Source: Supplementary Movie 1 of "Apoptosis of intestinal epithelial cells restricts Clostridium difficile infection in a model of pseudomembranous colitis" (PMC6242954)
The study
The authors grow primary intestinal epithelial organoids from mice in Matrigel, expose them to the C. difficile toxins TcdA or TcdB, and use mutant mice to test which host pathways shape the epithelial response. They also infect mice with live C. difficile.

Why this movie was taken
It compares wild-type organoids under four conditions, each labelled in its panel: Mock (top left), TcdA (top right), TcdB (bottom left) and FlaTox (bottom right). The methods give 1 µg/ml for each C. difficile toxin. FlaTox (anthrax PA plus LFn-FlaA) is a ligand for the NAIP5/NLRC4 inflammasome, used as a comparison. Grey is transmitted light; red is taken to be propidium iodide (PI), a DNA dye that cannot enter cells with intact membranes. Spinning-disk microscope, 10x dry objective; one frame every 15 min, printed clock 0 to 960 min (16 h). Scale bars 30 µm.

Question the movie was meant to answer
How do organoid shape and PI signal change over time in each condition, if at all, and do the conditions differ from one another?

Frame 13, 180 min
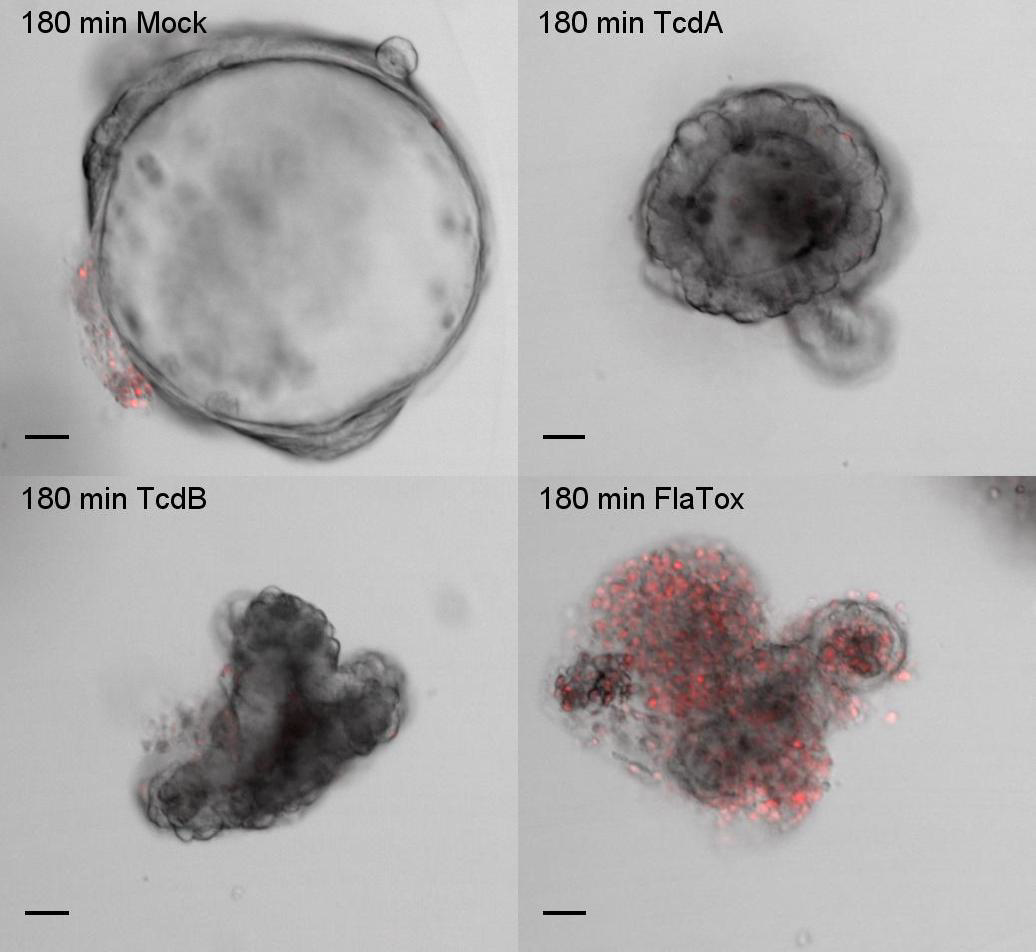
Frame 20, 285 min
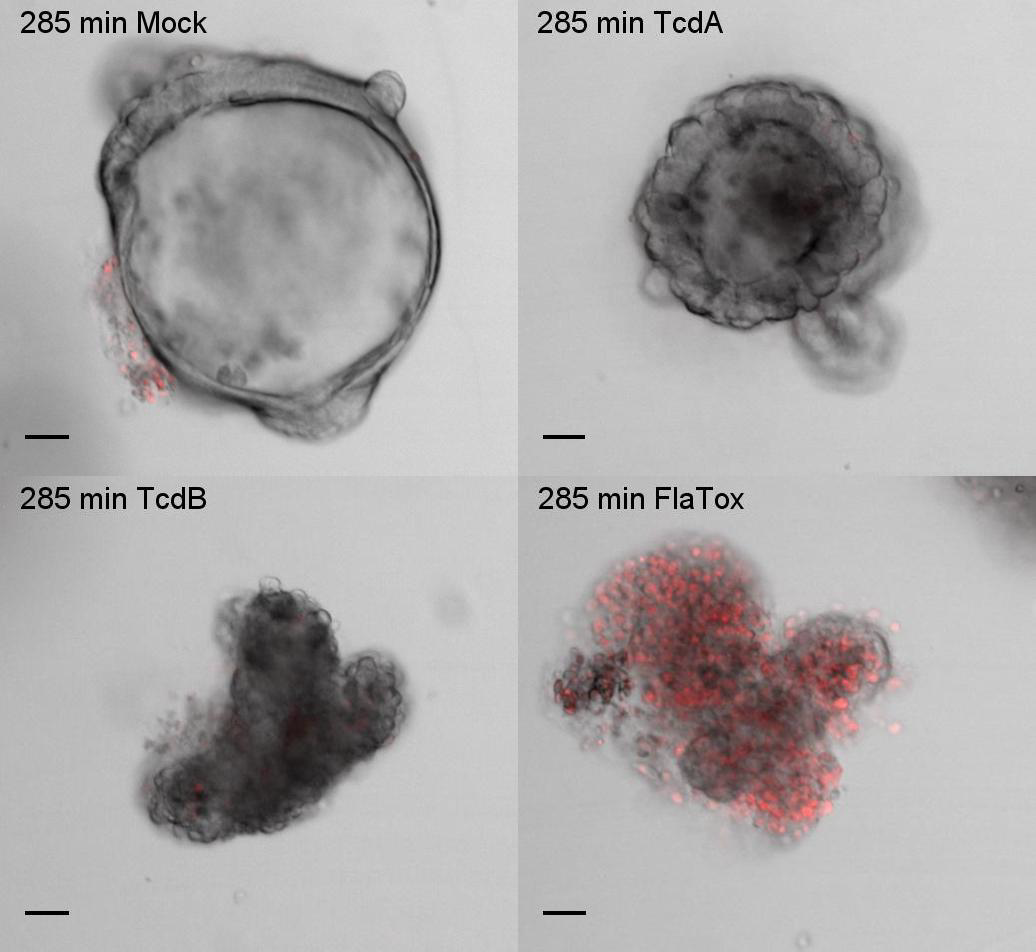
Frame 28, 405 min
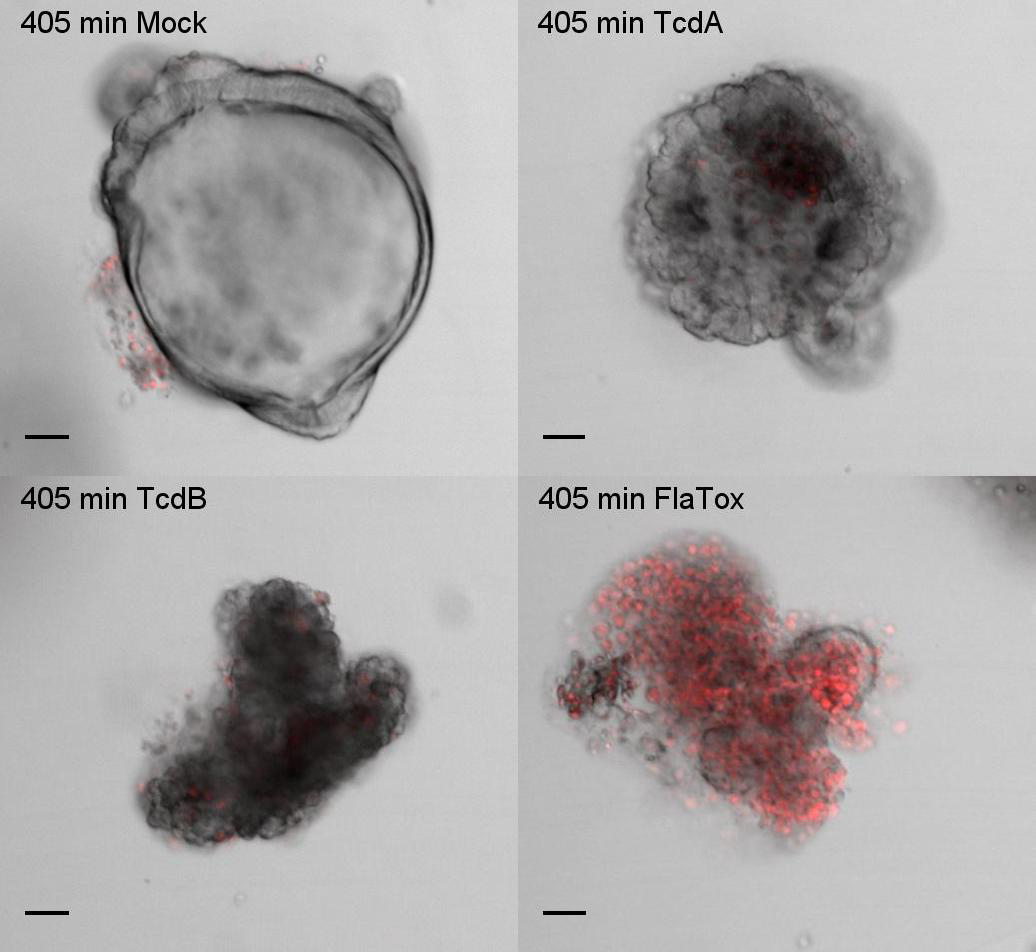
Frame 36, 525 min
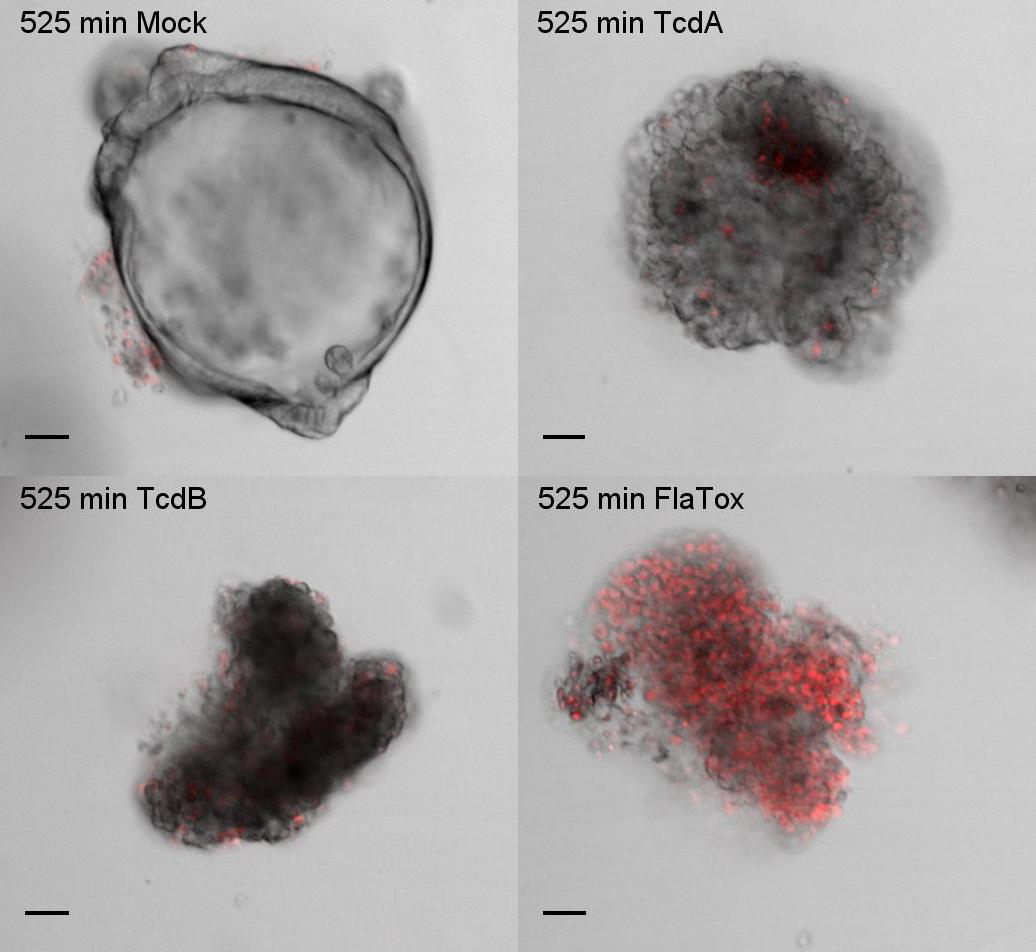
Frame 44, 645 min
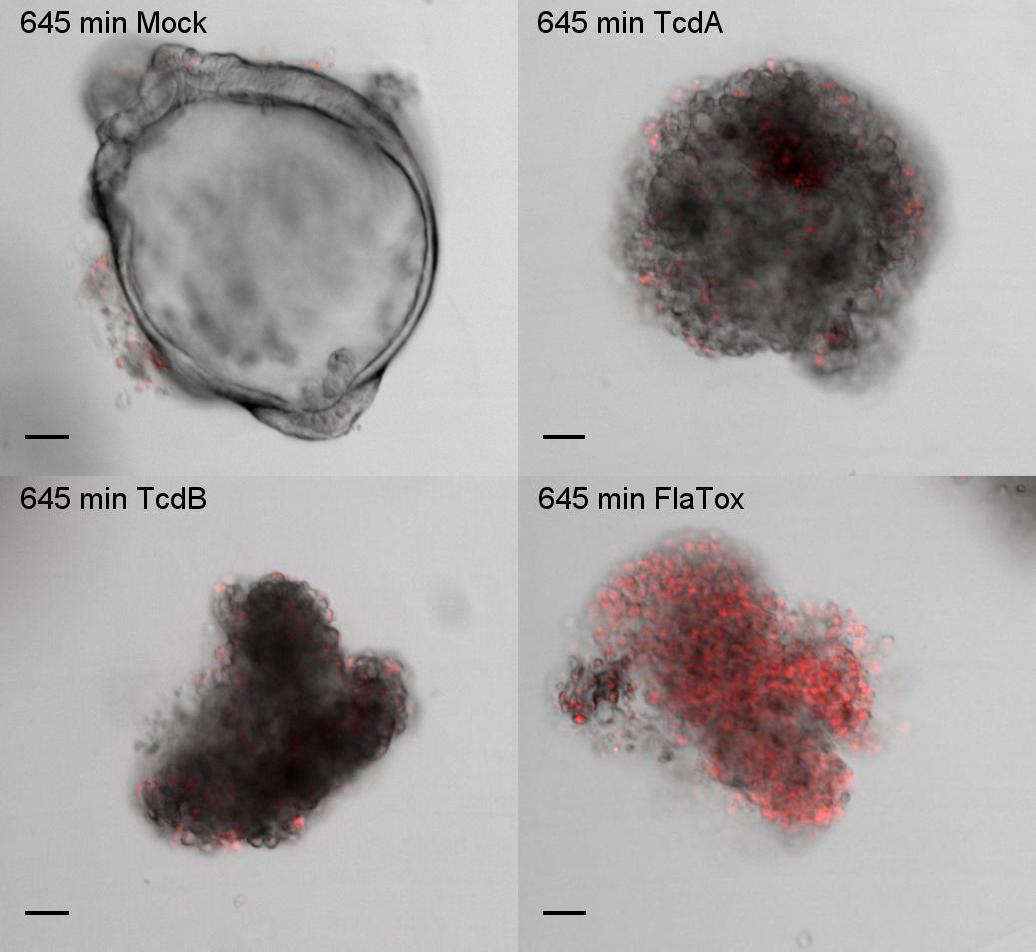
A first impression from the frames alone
Structural failure is about 3.5 h apart in TcdA and TcdB, but later PI uptake runs nearly in parallel. Frames: the TcdB epithelium collapses at 150-180 min, while TcdA keeps its luminal border until about 360-375 min. Both then gain rim PI at similar rates from about 400 min and are still rising at 960 min. If detachment started the death clock, TcdB should lead by hours. Inference: cell death may be timed from toxin entry or GTPase modification rather than from loss of architecture, so barrier collapse and membrane failure may be separate outputs. Slow, asynchronous PI uptake is compatible with apoptosis followed by late membrane rupture, and unlike the early FlaTox lysis. One organoid per toxin, with different starting shapes, limits this.

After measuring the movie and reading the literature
Toxin-treated gut organoids collapse hours before dying
In one gut organoid per toxin, the tissue lost its shape about two or more hours before its outer cells took up a death dye, and the TcdB organoid, which collapsed first, also began taking up dye roughly one to three hours earlier, so the claim that dye uptake starts together does not hold.

Untested first: whether toxin identity, collapse or toxin entry sets the time of death cannot be decided, because the movie holds one organoid per toxin and no caspase reporter or inactive toxin.

The first reader saw collapse about 3.5 h apart with PI then rising in parallel, and inferred that death is timed separately from architecture.

The collapse gap is real in this pair. TcdB folds in at 150-180 min; TcdA loses its luminal border at about 375-420 min. The events differ: TcdB shrinks by a third, TcdA fills in without shrinking.

The shared PI start is not. At the outer rim TcdB rises first: in 30 of 30 settings with fixed regions, by 120-165 min at the lowest threshold and 30-60 min at the highest, and in 16 of 18 spot-count settings. Against the lead, one spot-count setting ties and one reverses, and curves scaled to their own final level meet at half-height. Average slopes are similar, as the reader said, though not with the looser mask or early on. The parallel look comes mainly from TcdA luminal debris, which reddens as the lumen is lost; that dye reaches old debris is inference.

So "if detachment started the clock, TcdB should lead by hours" does not count against detachment: TcdB does lead. Nor is PI a fixed delay after collapse: TcdA's delay is shorter in 30 of 30 settings, although the first mask gave similar delays. About half of the collapse gap survives to PI onset. Two organoids cannot separate these clocks.

Separability of collapse and membrane failure is plausible but mixed in the source paper. One Casp3/7-deficient TcdB organoid is collapsed by 8 h with low PI, yet not at 4 h when its control is, and the Casp3/7-deficient TcdA organoid mostly keeps its outline (Fig 3d,e). TcdB organoids in Supplementary Fig 5 are collapsed at 4 h with little PI. Untreated cysts can also deflate, as in Mock here and Supplementary Fig 7C, so part of the TcdB shape change might be ordinary deflation.

The idea is not new. PMC3516567 separates rounding from death in HeLa cells, and PMC4323251 reports higher TcdB potency on most cell lines; PMC10674794 sees no TcdB advantage in human organoid monolayers. Fig 2d shows these same organoids without comparing toxin timing. What is left is one pair of measured intervals: low interest until repeated in many size-matched organoids.

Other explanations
1. Rim PI starts together regardless of collapse (reader's claim). About 5%. For: similar slopes; whole-body red and high thresholds converge. Against: TcdB first in 30 of 30 fixed-region and 16 of 18 spot-count settings.

2. Collapse starts a clock of fixed length. About 7%. For: near-equal delays with the first mask (173, 203 min). Against: TcdA delay shorter by 60-195 min in 30 of 30 fixed-region settings. A collapse-started clock of variable length is not excluded.

3. The TcdB collapse is partly ordinary deflation of a cyst, unrelated to the death clock. About 20%. For: untreated organoids deflate without much PI, namely Mock here (about 10%) and a WT Mock cyst between 4 and 8 h in Supp Fig 7C. Against: the TcdB body loses a third of its area, stays opaque and bumpy and never re-expands, and WT TcdB organoids collapse by 4 h in Supp Fig 5.

4. Organoid shape, Matrigel depth, toxin access or supplier, not toxin identity, sets the timing. Likely to contribute, about 40%; not separable at n=1 each.

5. Opacity, crowding of rim cells or panel scaling alters the lag materially. About 20%. Crowding and scaling could inflate the lead; opacity would hide TcdB red. Scaling to each final level keeps the early lead.
Rivals 3-5 overlap with the main reading, so figures do not sum to 100%.

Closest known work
Nearest: PMC3516567 (opened). HeLa cells on low-dose TcdB round but stay alive; cytopathic and cytotoxic effects are called functionally distinct. Same: shape failure separated from death. Differs: separated by dose, cell line, high-dose death is rapid necrosis.
PMC4323251 (opened): time-resolved impedance; TcdB 100-1000 times more potent than TcdA except in T84 cells. Same: TcdB effect on shape stronger/earlier. Differs: cell lines, no collapse-to-PI interval.
PMC4690124 (review, opened): cytopathic and cytotoxic effects treated separately.
PMC10674794 (opened): human colonic organoid monolayers; TcdA about as efficient as TcdB on barrier, so no TcdB advantage there; introduction says cell loss is minor in barrier dysfunction.
PMC6242954 (source, opened): Fig 3e, Supp Fig 5.
Search entries only, not opened: PMC4728547, PMC6628394, PMC3060812.
Left as new: only the measured collapse-to-rim-PI intervals in one mouse organoid per toxin; too few to be a finding.

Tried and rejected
Whole-panel and whole-body red: mixes rim cells with luminal debris and unequal areas. First mask: loose on TcdA lower left; kept only as a comparison. Best time-shift fits (30-120 min): depend on free amplitude. Sector Mann-Whitney p value: sectors are not independent. Core red as a death measure: opaque core and old debris. A check Mock mask fails in at least one frame, so Mock area comes from a check. A fixed collapse-to-PI delay, suggested by a check, was rejected for this pair after the fixed-region test.

